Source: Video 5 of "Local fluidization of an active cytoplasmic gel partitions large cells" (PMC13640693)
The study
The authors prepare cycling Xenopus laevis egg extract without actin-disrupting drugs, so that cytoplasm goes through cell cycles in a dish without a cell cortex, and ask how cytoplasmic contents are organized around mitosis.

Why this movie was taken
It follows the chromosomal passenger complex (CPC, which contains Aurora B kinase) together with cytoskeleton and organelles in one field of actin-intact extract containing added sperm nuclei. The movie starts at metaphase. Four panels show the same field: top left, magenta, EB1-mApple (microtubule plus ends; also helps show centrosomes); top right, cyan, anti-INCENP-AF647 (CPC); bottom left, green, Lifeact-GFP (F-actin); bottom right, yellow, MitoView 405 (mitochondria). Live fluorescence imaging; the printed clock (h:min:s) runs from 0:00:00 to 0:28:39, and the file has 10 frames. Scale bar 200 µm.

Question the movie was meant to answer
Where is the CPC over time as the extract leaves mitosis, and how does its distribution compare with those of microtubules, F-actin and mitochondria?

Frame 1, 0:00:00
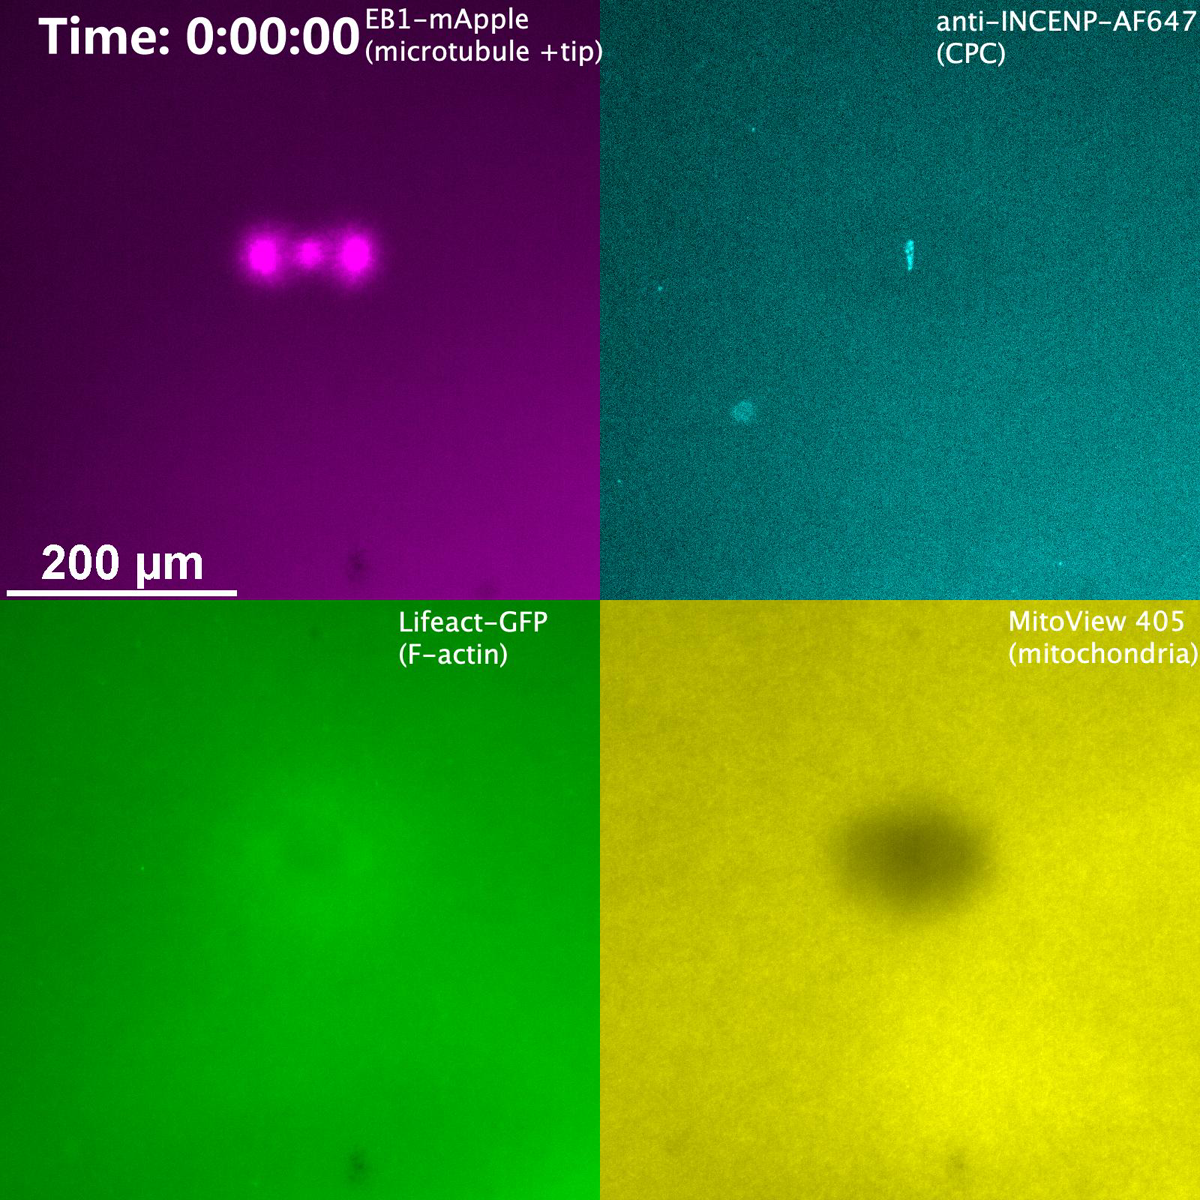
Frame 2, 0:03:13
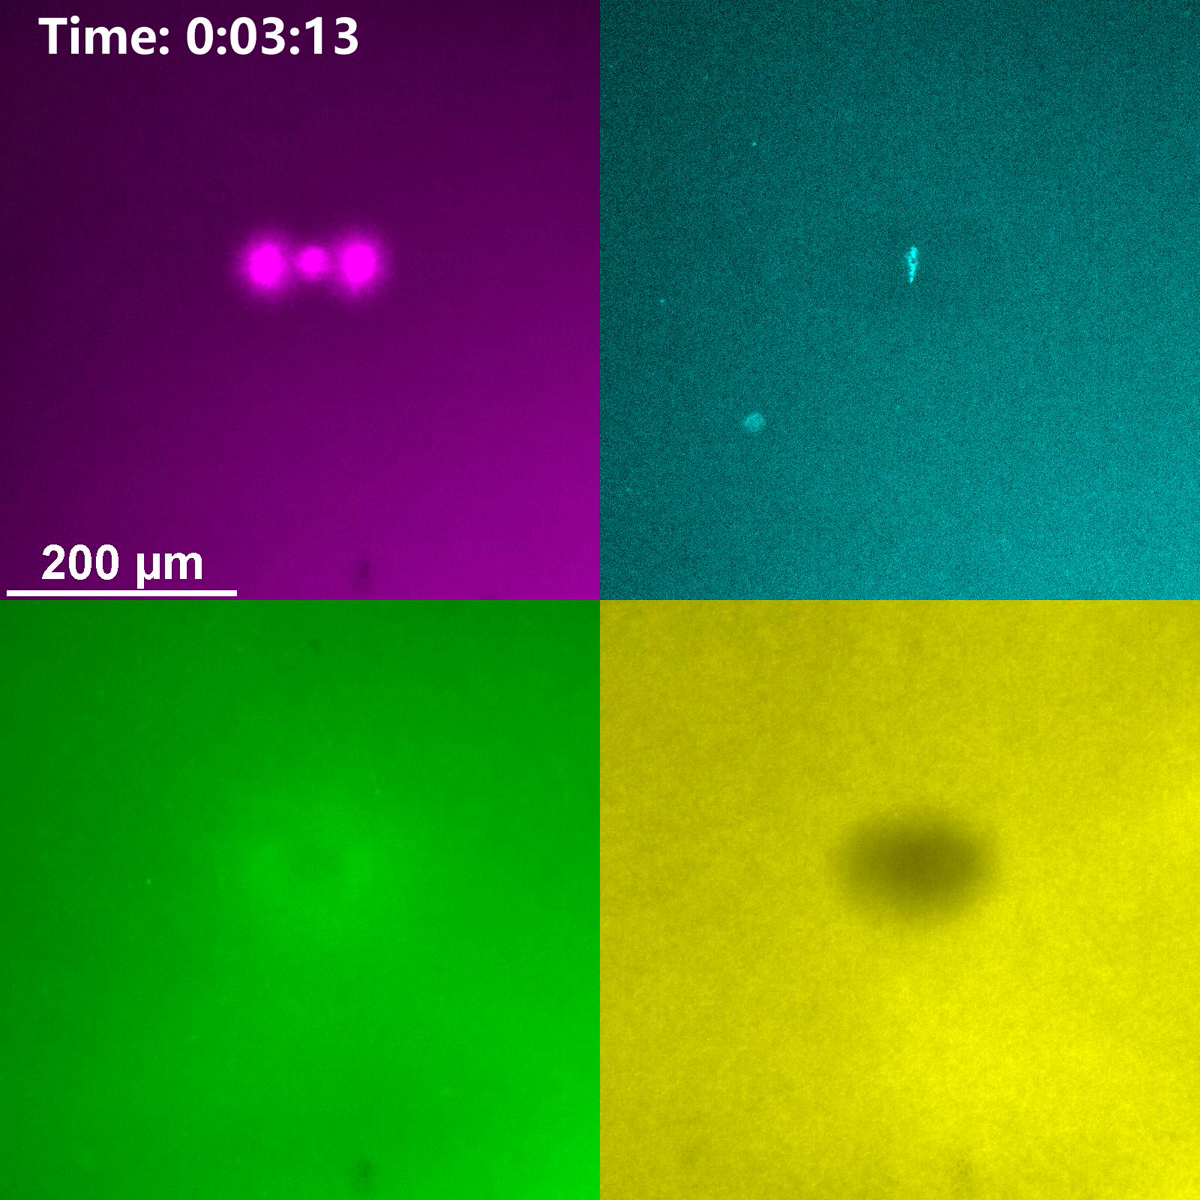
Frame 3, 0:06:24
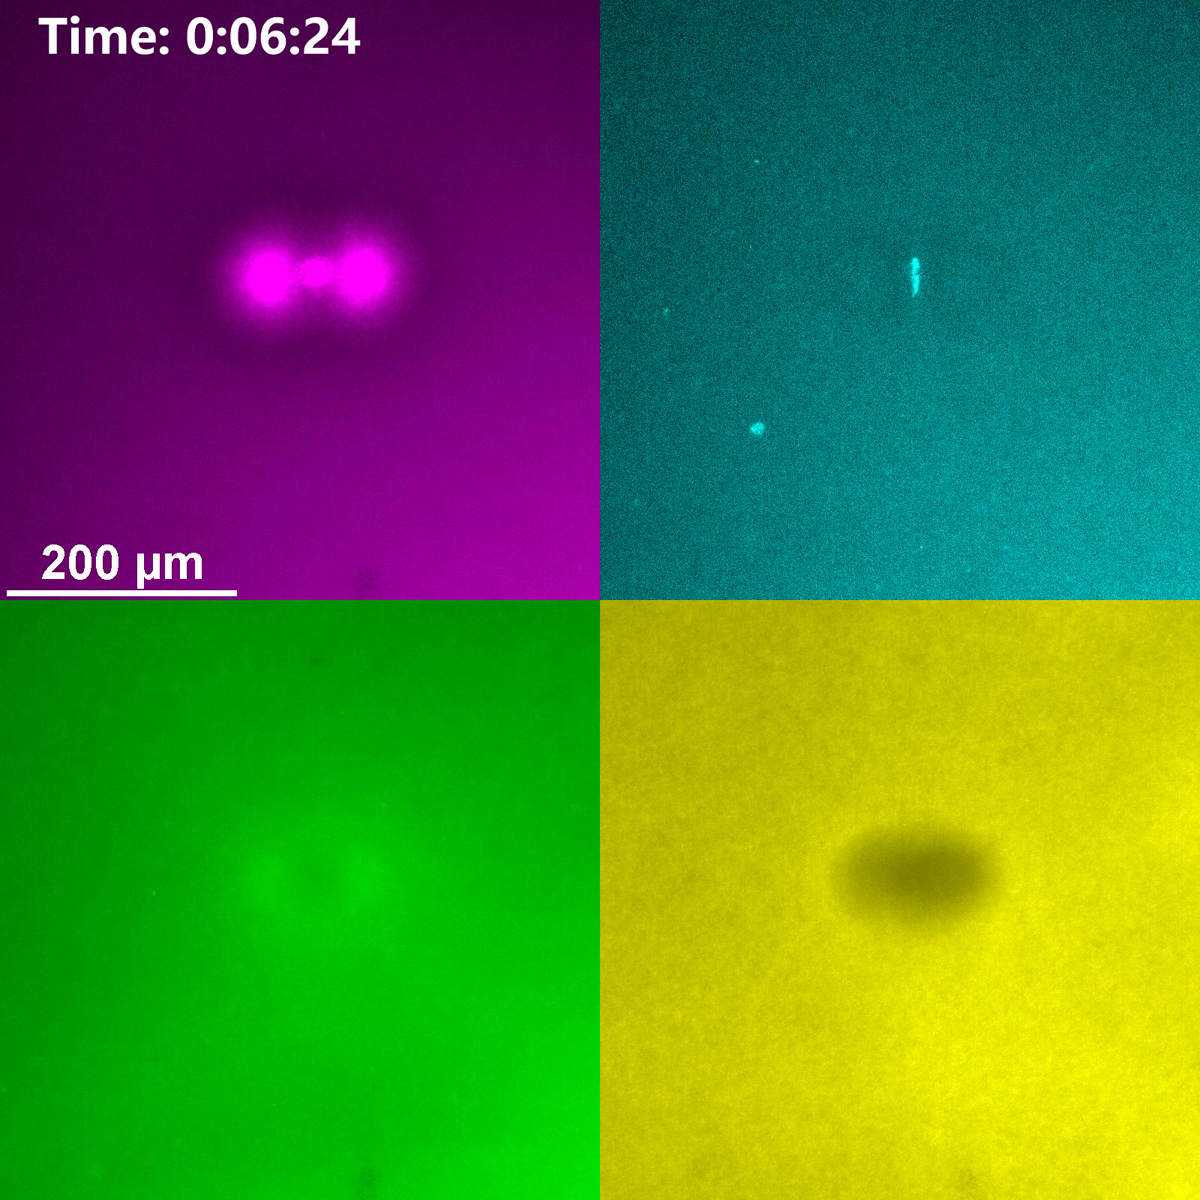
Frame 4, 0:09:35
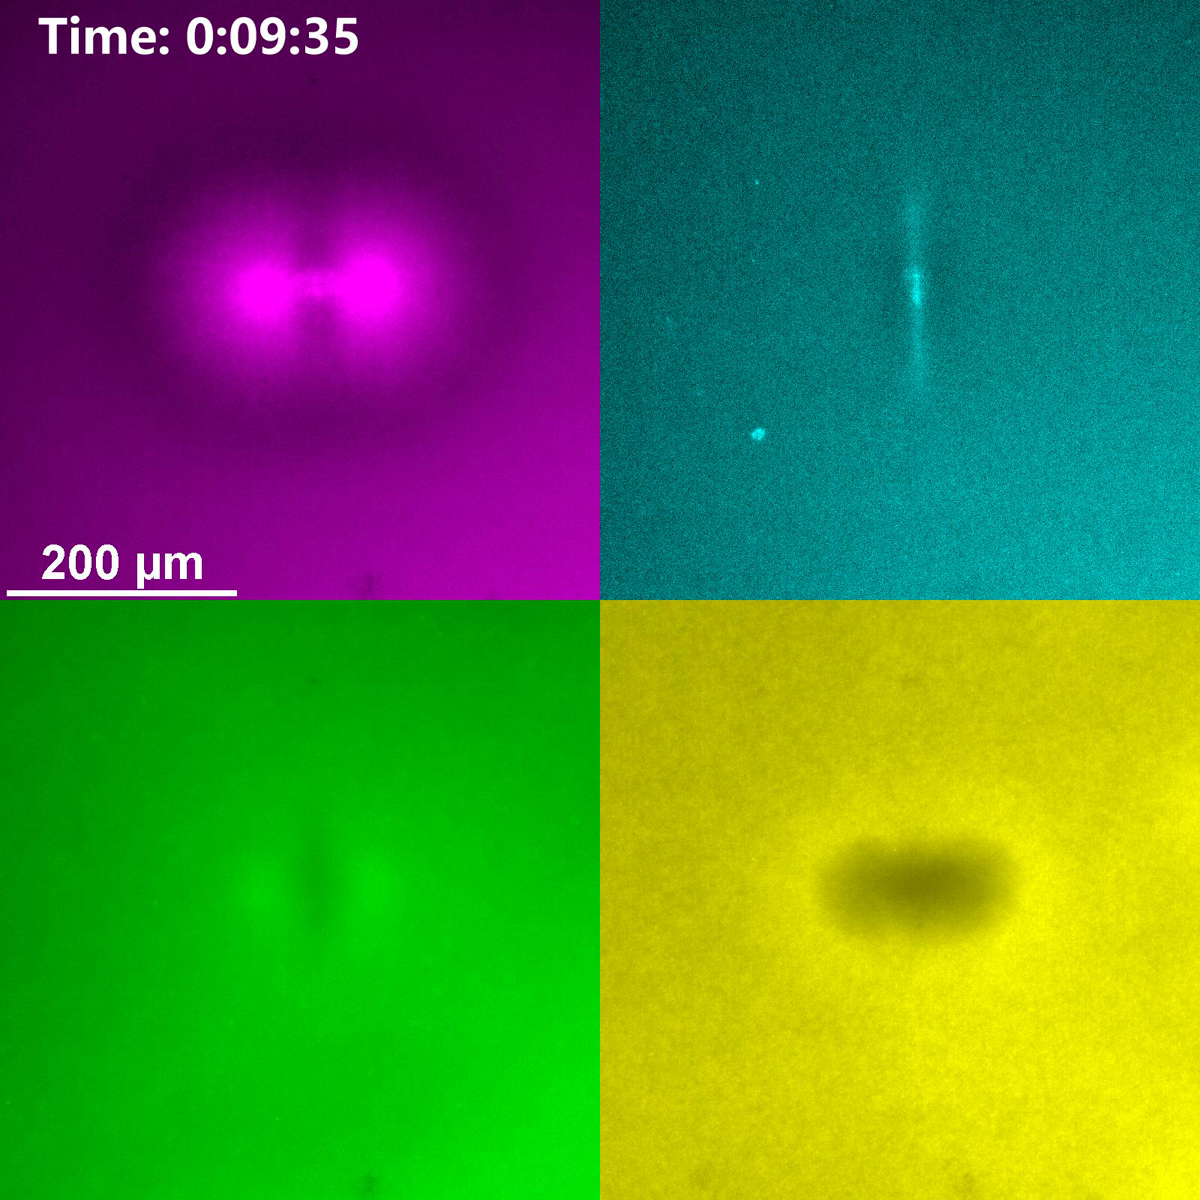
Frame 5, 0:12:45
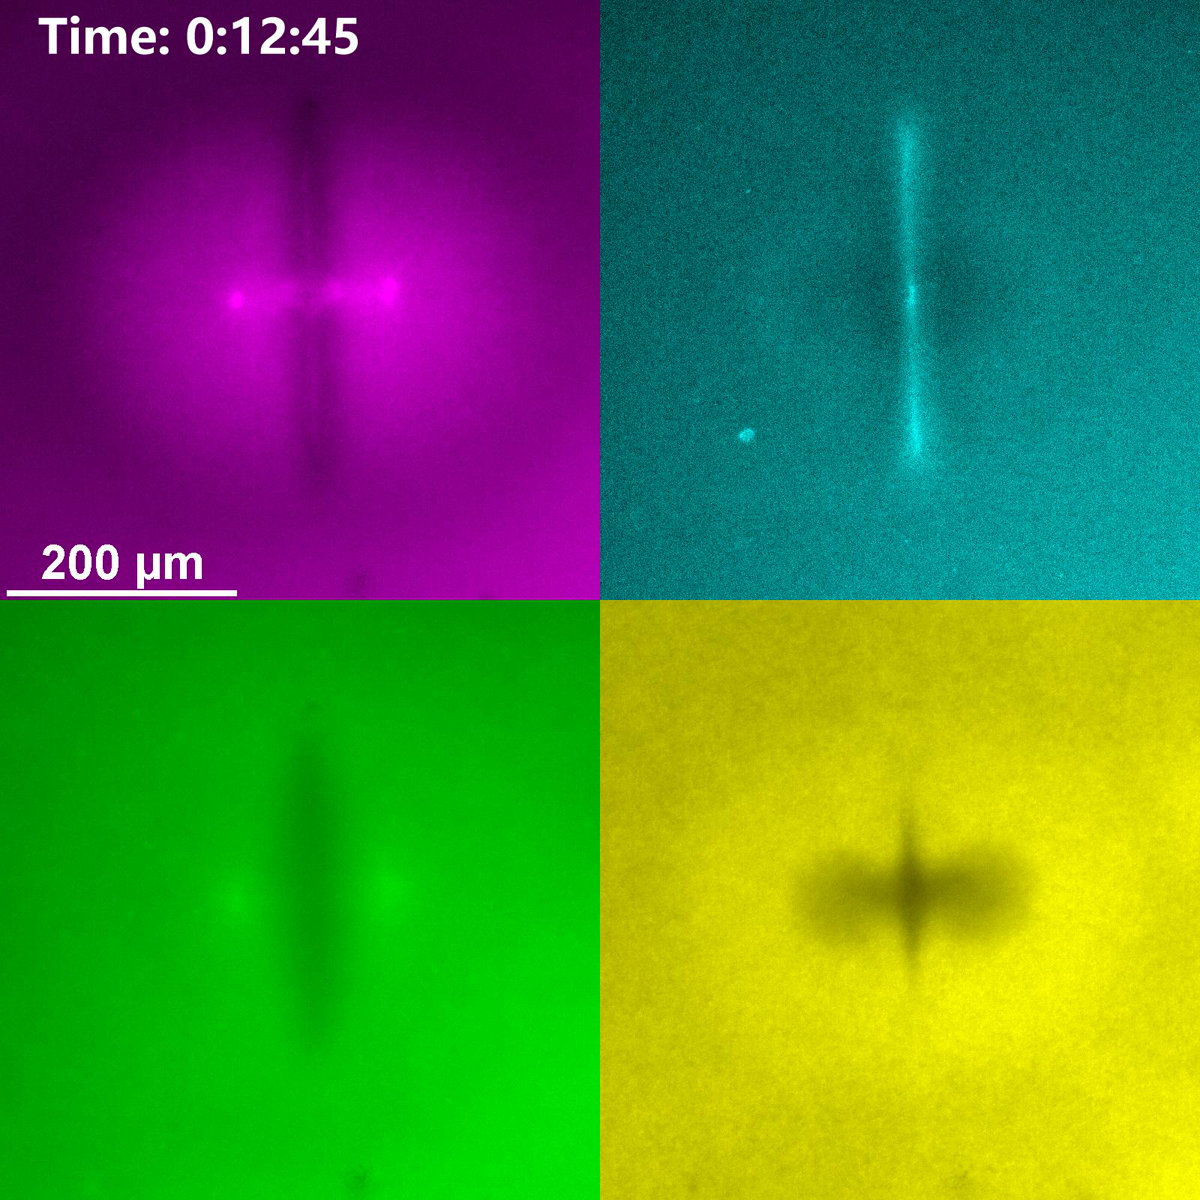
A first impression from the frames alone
A stray particle acts as a flow tracer and reverses direction when the aster front reaches it. Frames: the particle drifts with the field and slightly toward the spindle until 9:35, then turns and moves away from the midplane at roughly 6-7 µm/min until 22:19. It then slows to a few µm/min or less by 28:39. At 9:35 the EB1 front is about 130 µm from centre along the axis, and by 12:45 it is near 190 µm, about the particle's distance. Inference: cytoplasm becomes mechanically coupled to the moving aster as the front arrives, so even inert material well off the spindle axis is carried outward. The notes ignored this particle. It suggests bulk flow contributes to partitioning, though one particle is thin evidence and it may bind microtubules or motors.

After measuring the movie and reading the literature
Debris drifts, then moves outward with the asters
A stray bright particle and three fainter specks, all in the left half of one field, stop drifting and move away from the division plane near the time the growing microtubule aster reaches them, as expected from the whole-cytoplasm flow that the paper already measures with inert beads.

Tests that came out against the finding, or could not be run, come first. The apparent repeat in Video 3 failed: measured along the separation axis, neither of two objects reverses, and only one moves outward. The four outward specks all lie in the left half, where the whole field also drifts left. Only one of four starts outward in the same interval as its local EB1 rise. The bead movie, which could settle timing, was not among the five files opened, and no source figure could be viewed.

What is seen in one movie: as the extract leaves mitosis, a bright particle about 187 µm from the spindle centre drifts with the field, turns between 9:35 and 12:45, moves left at about 6 µm/min, then slows. The midplane starts drifting left too, so motion relative to it is 3.0-4.2 µm/min, or 1.7-2.6 against a right-side speck. Before the turn it is nearly still relative to the midplane after the first interval. Much of the "reversal" is therefore a change of drift.

Three fainter specks on the left also begin moving outward, reaching 5-7 µm/min. Two specks on the right, without a clear EB1 rise, do not. Chance linking does not explain the tracks: 8 found, 0.015 expected, though parts of two outward tracks were linked by hand. Mitochondrial texture moves outward relative to the midplane in patches on both sides, with modest correlations. So the movement is bulk flow rather than one particle's behaviour or left-side drift alone.

The cause of the onset is untested. The bright particle moves one interval before its main EB1 rise, one speck with it, and two become fast one or two intervals later. Front arrival, spreading of the flow as the midplane clears, and contraction cannot be separated at 3-min sampling. Inertness and identity of the particle are also untested; it shrinks and then enlarges, and lacks the late actin signal of daughter nuclei.

The source paper reports the main effect with passivated beads: outward motion through each aster at about 5 µm/min with the centrosomes, inward flow along the midplane, and dependence on F-actin and myosin II. Pelletier 2020 described co-movement inside asters, opposite flow along interaction zones, and inward organelle movement at the aster edge. What remains is the timing of each tracer against the front, and these data do not resolve it.

Verdict: the motion is real, smaller than stated once drift is removed, and ordinary given the paper. The front-trigger claim is not established.

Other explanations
1. Whole-field drift alone: for, it starts with the turn, is leftward, and supplies roughly a third to a half of A's speed; all outward specks are on the left. Against, motion remains after midplane or G subtraction, and right-side mitochondria also move outward relative to the midplane. 10% as sole cause; certain as a contributor.
2. Flow set by midplane clearing and contraction, only correlated with the front: fits scattered onsets and lack of outward motion at G and H. About 60% for timing.
3. Motor transport of A: dynein would pull it inward; four specks move alike. Plus-end transport not excluded. 5%.
4. A is a stray nucleus or chromatin: it shrinks then swells, but lacks the F-actin signal and mitochondrial gap of daughter nuclei; focus change fits too. 20% for identity only.

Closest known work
PMC13640693 (source, opened): same outward flow with many passivated beads at 10 s intervals, plus perturbations; does not, in text read, plot onset against front arrival. PMC7759381 (Pelletier 2020, opened, passages): in interphase extract, organelles inside asters flow with them, those along interaction zones flow oppositely, and organelles show a burst of dynein-dependent inward movement at the growing aster edge. Same: material joins a moving aster gel. Differs: artificial MTOCs, no single-tracer turn. PMC12979205 (search abstract only, not opened): related partitioning system. What is left as new: only the per-tracer timing against the front, which these data do not resolve.

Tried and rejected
Video 3 as a repeat (withdrawn after). Steepest-slope EB1 front detection failed along C and at late frames, so local EB1 was used. Specks C and D are lost before the turn; another right-side track (frames 2-5, near 402,545) ends at 12:45 and shows no outward motion. F's early points and E's later ones are hand-linked on faint spots. The automatic linker recovered F only from frame 5, and E only in frames 4-7. Saturation and other-channel signal at A: none.

